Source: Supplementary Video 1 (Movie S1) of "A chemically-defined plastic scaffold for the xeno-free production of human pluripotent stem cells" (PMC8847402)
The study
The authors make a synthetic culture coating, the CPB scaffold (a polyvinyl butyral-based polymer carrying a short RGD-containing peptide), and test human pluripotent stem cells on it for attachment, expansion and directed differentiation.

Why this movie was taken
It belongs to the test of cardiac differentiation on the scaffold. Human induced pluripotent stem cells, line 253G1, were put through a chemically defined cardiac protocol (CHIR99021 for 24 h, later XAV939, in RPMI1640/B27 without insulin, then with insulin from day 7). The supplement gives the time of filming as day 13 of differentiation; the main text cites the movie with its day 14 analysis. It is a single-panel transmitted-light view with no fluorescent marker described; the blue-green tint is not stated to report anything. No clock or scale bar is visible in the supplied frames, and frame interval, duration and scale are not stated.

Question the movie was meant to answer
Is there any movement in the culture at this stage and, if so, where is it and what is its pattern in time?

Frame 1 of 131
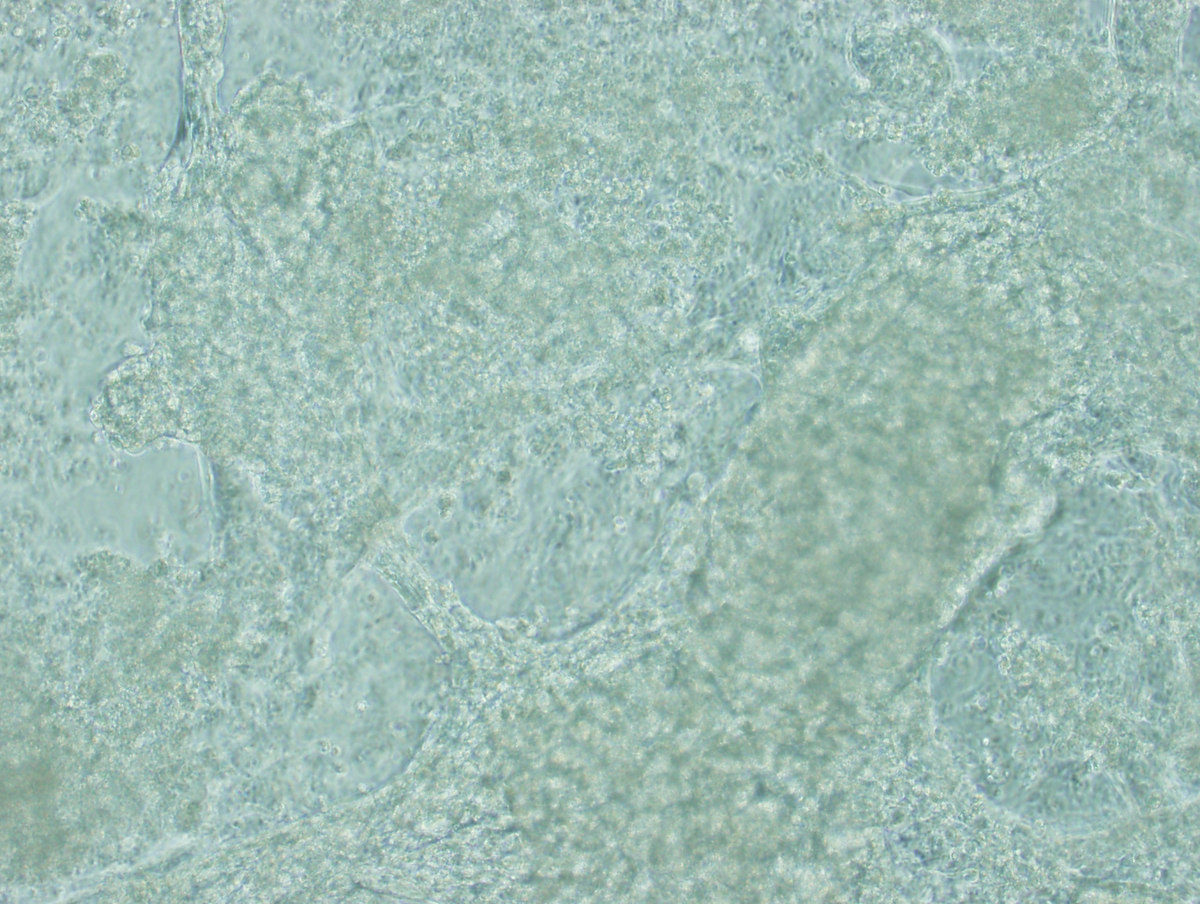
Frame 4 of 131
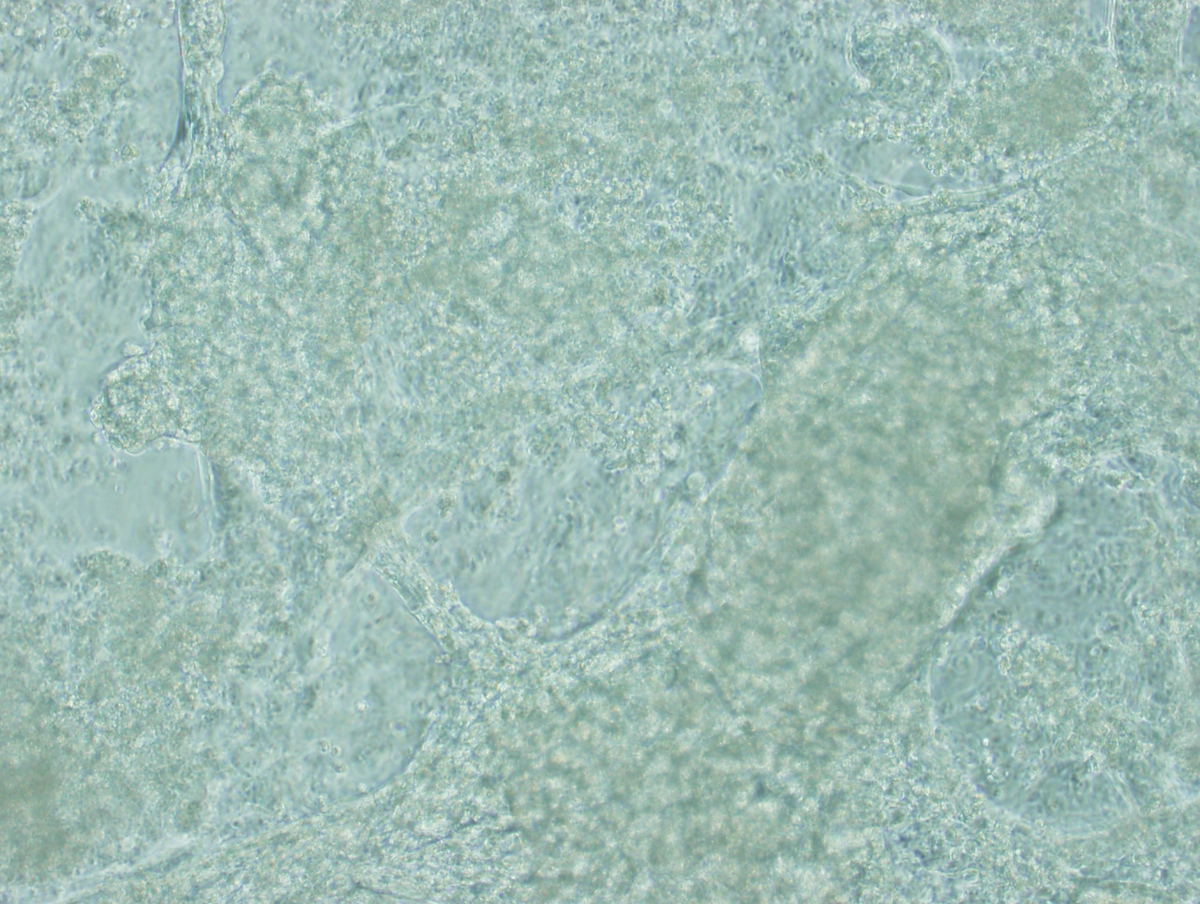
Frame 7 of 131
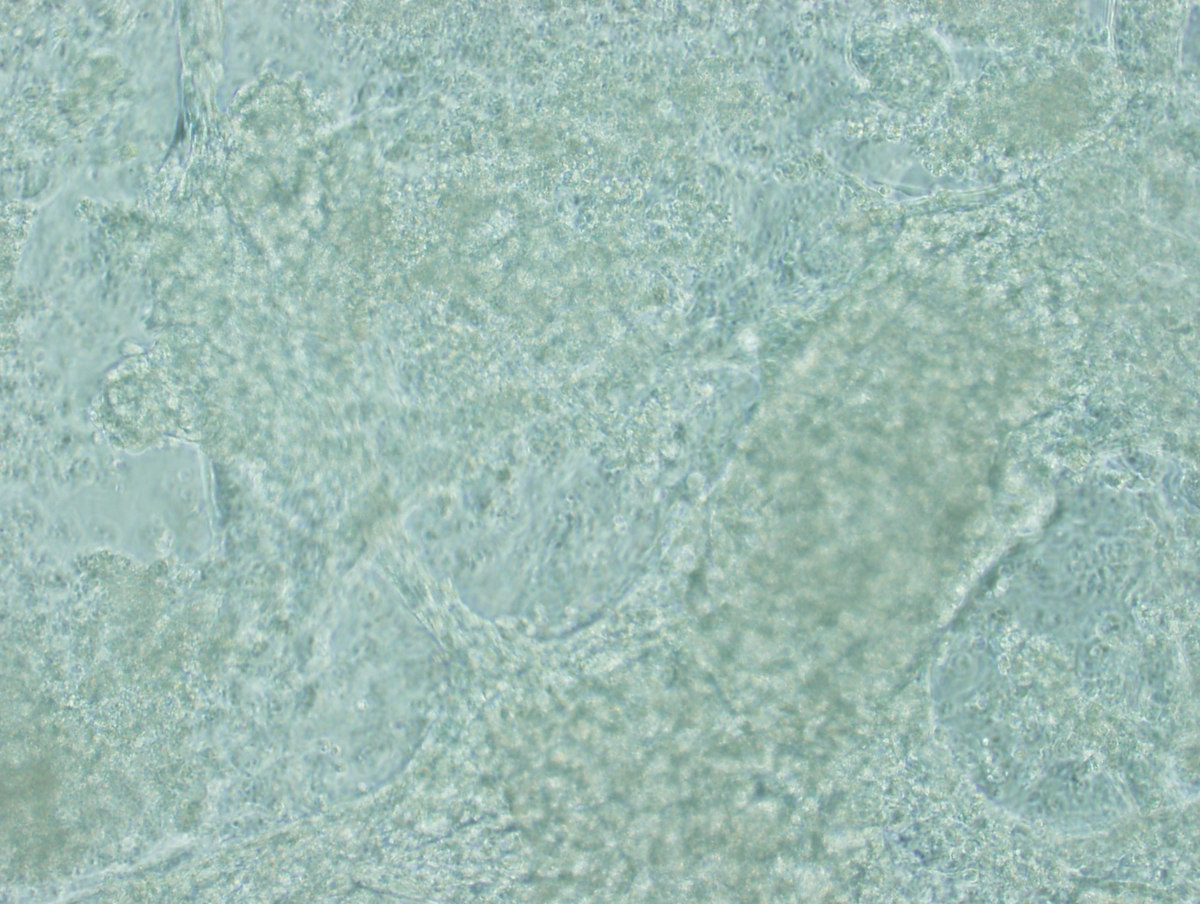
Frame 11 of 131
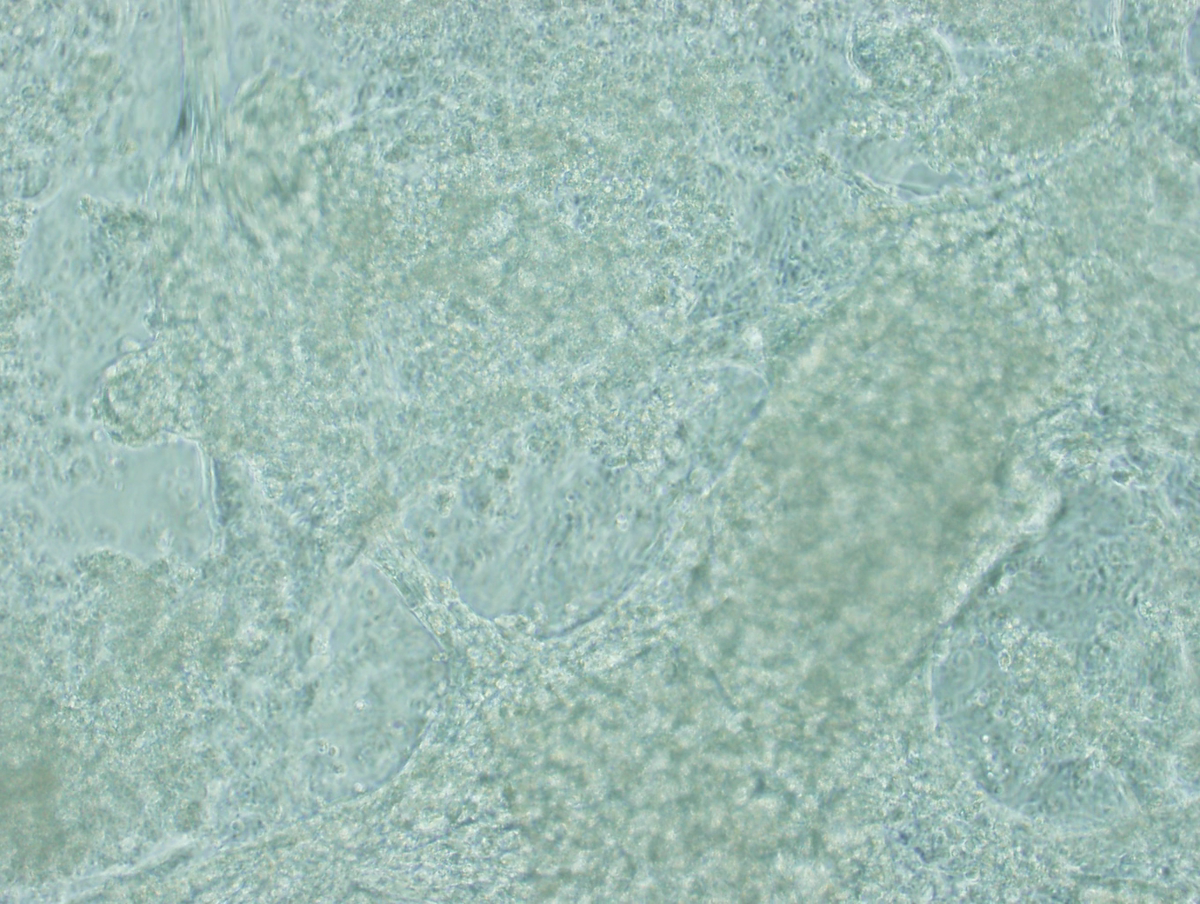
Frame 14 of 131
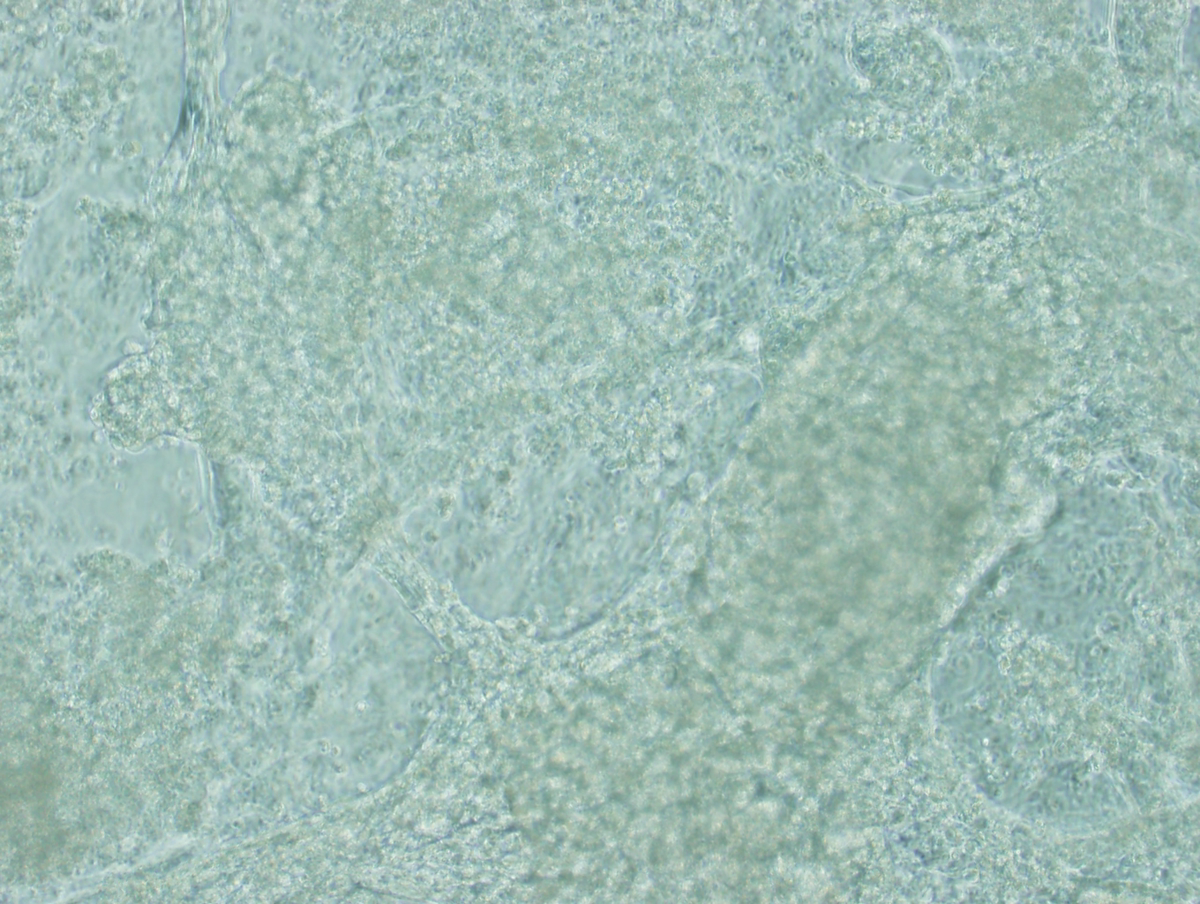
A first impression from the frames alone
Local extra twitch with recoil, followed almost at once by a full-size beat. Seen: the kymograph across the cord shows two brief inward moves, near frames 8 and 10, with recoil between them. The first came from the mound while the thick central mass hardly moved; the mass joined only in the second. The other eight beats show one inward move each. The same corner therefore appears to shorten twice within about a quarter of a normal cycle, although a single displacement lasts 2-3 frames. Established: cardiomyocytes are refractory for much of each action potential, so the same cells should not give two full twitches so close together. Inference: separate cells may have fired in turn, the mound may have been dragged the second time, or a local beat may have spread late through a poorly coupled path. A more speculative reading is that the mound's tug stretched neighbouring tissue and mechanically triggered the full beat. Scrambled frame order fits poorly, because frames 8 and 10 differ in whether the mass moves.

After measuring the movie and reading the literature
One patch twitches alone before the shared beat
Once in nine beats, one patch in a sheet of young human heart cells contracted by itself and, before it had fully relaxed, shortened again as the usual shared beat arrived.

What cannot be tested comes first: there is no clock, no calcium or voltage signal and no second movie, and the event happens once. Cause and coupling are therefore inferred.

The movie shows a day-13 sheet of human iPSC-derived heart cells beating nine times. In eight of nine beats the tissue on the left (a mound and a cord above it) never shortens alone; left and right shorten within a frame or so of each other, and the cord then makes its own large upward pull. The first beat is different, and the first reader saw this correctly.

At frames 7-9 only the left contracts. In regions drawn from a normal beat, the left shortens by 5.5% at frame 8 while the right does not (+0.2%); one frame later the left is at 2.2%, and at frame 10 both sides shorten by nearly 4%. Mound and cord top move towards each other, and the mass is only drawn slightly towards them. Frames 7-9 leave the three largest residuals of the movie, whereas frames 10-13 are an ordinary beat.

The artefact to fear was two swapped frames, since 7-9-8-10 would smooth the cord trace. After subtracting the fading twitch, frame 9 already shows the first motion of a full beat in the lower field (cosine 0.84-0.94 for coefficients 0.3-0.7, but 0.29 unsubtracted), and frame 7 does not (0.30). Dropped frames are not excluded, and the quick relaxation is compatible with them; they would change the interval, not the event.

Where the full beat starts bears on the interpretation. Five other beats were caught early enough to judge. One supplied the template, three agree and one does not clearly agree. So the full beat probably began in the usual lower field, not beside the mound, and late spread from the patch is unlikely. The tug did reach the lower field, by 0.6 to 1.7 px, so mechanical triggering is not excluded, but eight of eight other beats needed no tug. Passive drag of the patch in the second shortening also remains possible. The best reading, at about 60%, is a weakly coupled second focus that fired once just before the ordinary beat.

The source passages and supplement text read say only that the cells beat; Figure 8 shows no beating data, and the Figure S9 image could not be opened. The nearest paper, PMC7552607, already shows a partner beating twice per synchronised cycle in chick tissue. What is left as new is a single human example in which the local beat comes first.

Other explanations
1. The second shortening of the patch is passive drag by the mass (about 15%). For: frame 10 fits the normal beat, whose left-side motion may be partly passive. Against: left strain re-deepens from -2.2 to -3.9% together with the right; not decisive.
2. The local beat spread late and became the full beat (about 8%). Against: first motion of the full beat at frame 9 is across the field from the mound. For: where the wave starts is read from motion only, and 1 of 4 independent early frames did not match.
3. The tug mechanically triggered the full beat (about 7%). For: the full beat starts one frame after the tug, and the tug did reach that zone (frame 8: lower centre -1.3, -1.1 px; lower right -0.6, -0.2 px), which weakens my earlier statement that it barely moved. Against: 8 of 8 other beats start with no tug; a random local event would fall within 3 frames before a beat about 3 times in 13.
4. Swapped or spliced frames (under 5%). Order 7-9-8-10 would smooth the cord trace, but frame 9 carries the start of the full beat and frame 7 does not. This depends on subtracting the fading twitch. Even swapped, frame 8 matches no other beat.
5. Dropped frames: not excluded, and the fast relaxation is compatible with them. They would alter the interval, not remove the event: frame 9 still holds about 40% of the local shortening as the full beat begins.
6. Multi-peak contraction on rigid plastic (about 5%). Against: that returns every beat; this is 1 of 9.

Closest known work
NEAREST: PMC7552607 (passages opened): joined chick heart fragments followed by optical flow. Before 1:1 synchrony they show 1:n beating, and a pacemaker fragment can beat twice in one synchronised cycle (16 of 227 entrainments in one 2-min movie). Same: one of two coupled regions beats an extra time. Differs: their extra beat follows the follower's contraction (reentry-like). Left as new: one instance, in a human iPSC sheet, with the local beat first and the full beat's first motion elsewhere.
PMC9299844 (passages opened): hiPSC-cardiomyocyte sheets on rigid plastic show multi-peak regional contraction with uniform action potentials. Differs: recurs every beat, mechanical in origin.
PMC9541716 (passages opened): murine cultures whose site of origin switches often. Differs: electrical recording of changing origins.
PMC12900431 (passages opened): phase resetting in hiPSC-CM spheroids and modelled parasystole. Differs: no filmed sheet in the passages read.
PMC7511828 (passages opened): hiPSC-CM sheets where contraction starts at several sites under one electrical wave. Differs: no isolated local beat in the passages read.
PMC5644204 (opened): keyword passages held nothing directly comparable.

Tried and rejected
Frame swap 8/9: judged unlikely from the early full-beat component in frame 9. Without drift correction, frames 80, 119 and 105 matched frame 23 poorly (cosine 0.55, 0.37, 0.04); with the slow drift before each beat removed they match (0.87, 0.91, 0.85), and frame 93 still does not clearly match (0.56). Codec block-copy test of order: uninformative, almost no identical blocks during beats. Whole-field shift or focus jump: median shift at frame 8 is 0.4 and 1.2 px, motion is uneven across the field and brightness is flat. Strain mask drawn from frame 8 itself: replaced by one from a normal beat to avoid selection. Extra event behind the long 19.4-frame gap: none among the top residuals. A phase-correlation script failed; template matching replaced it.

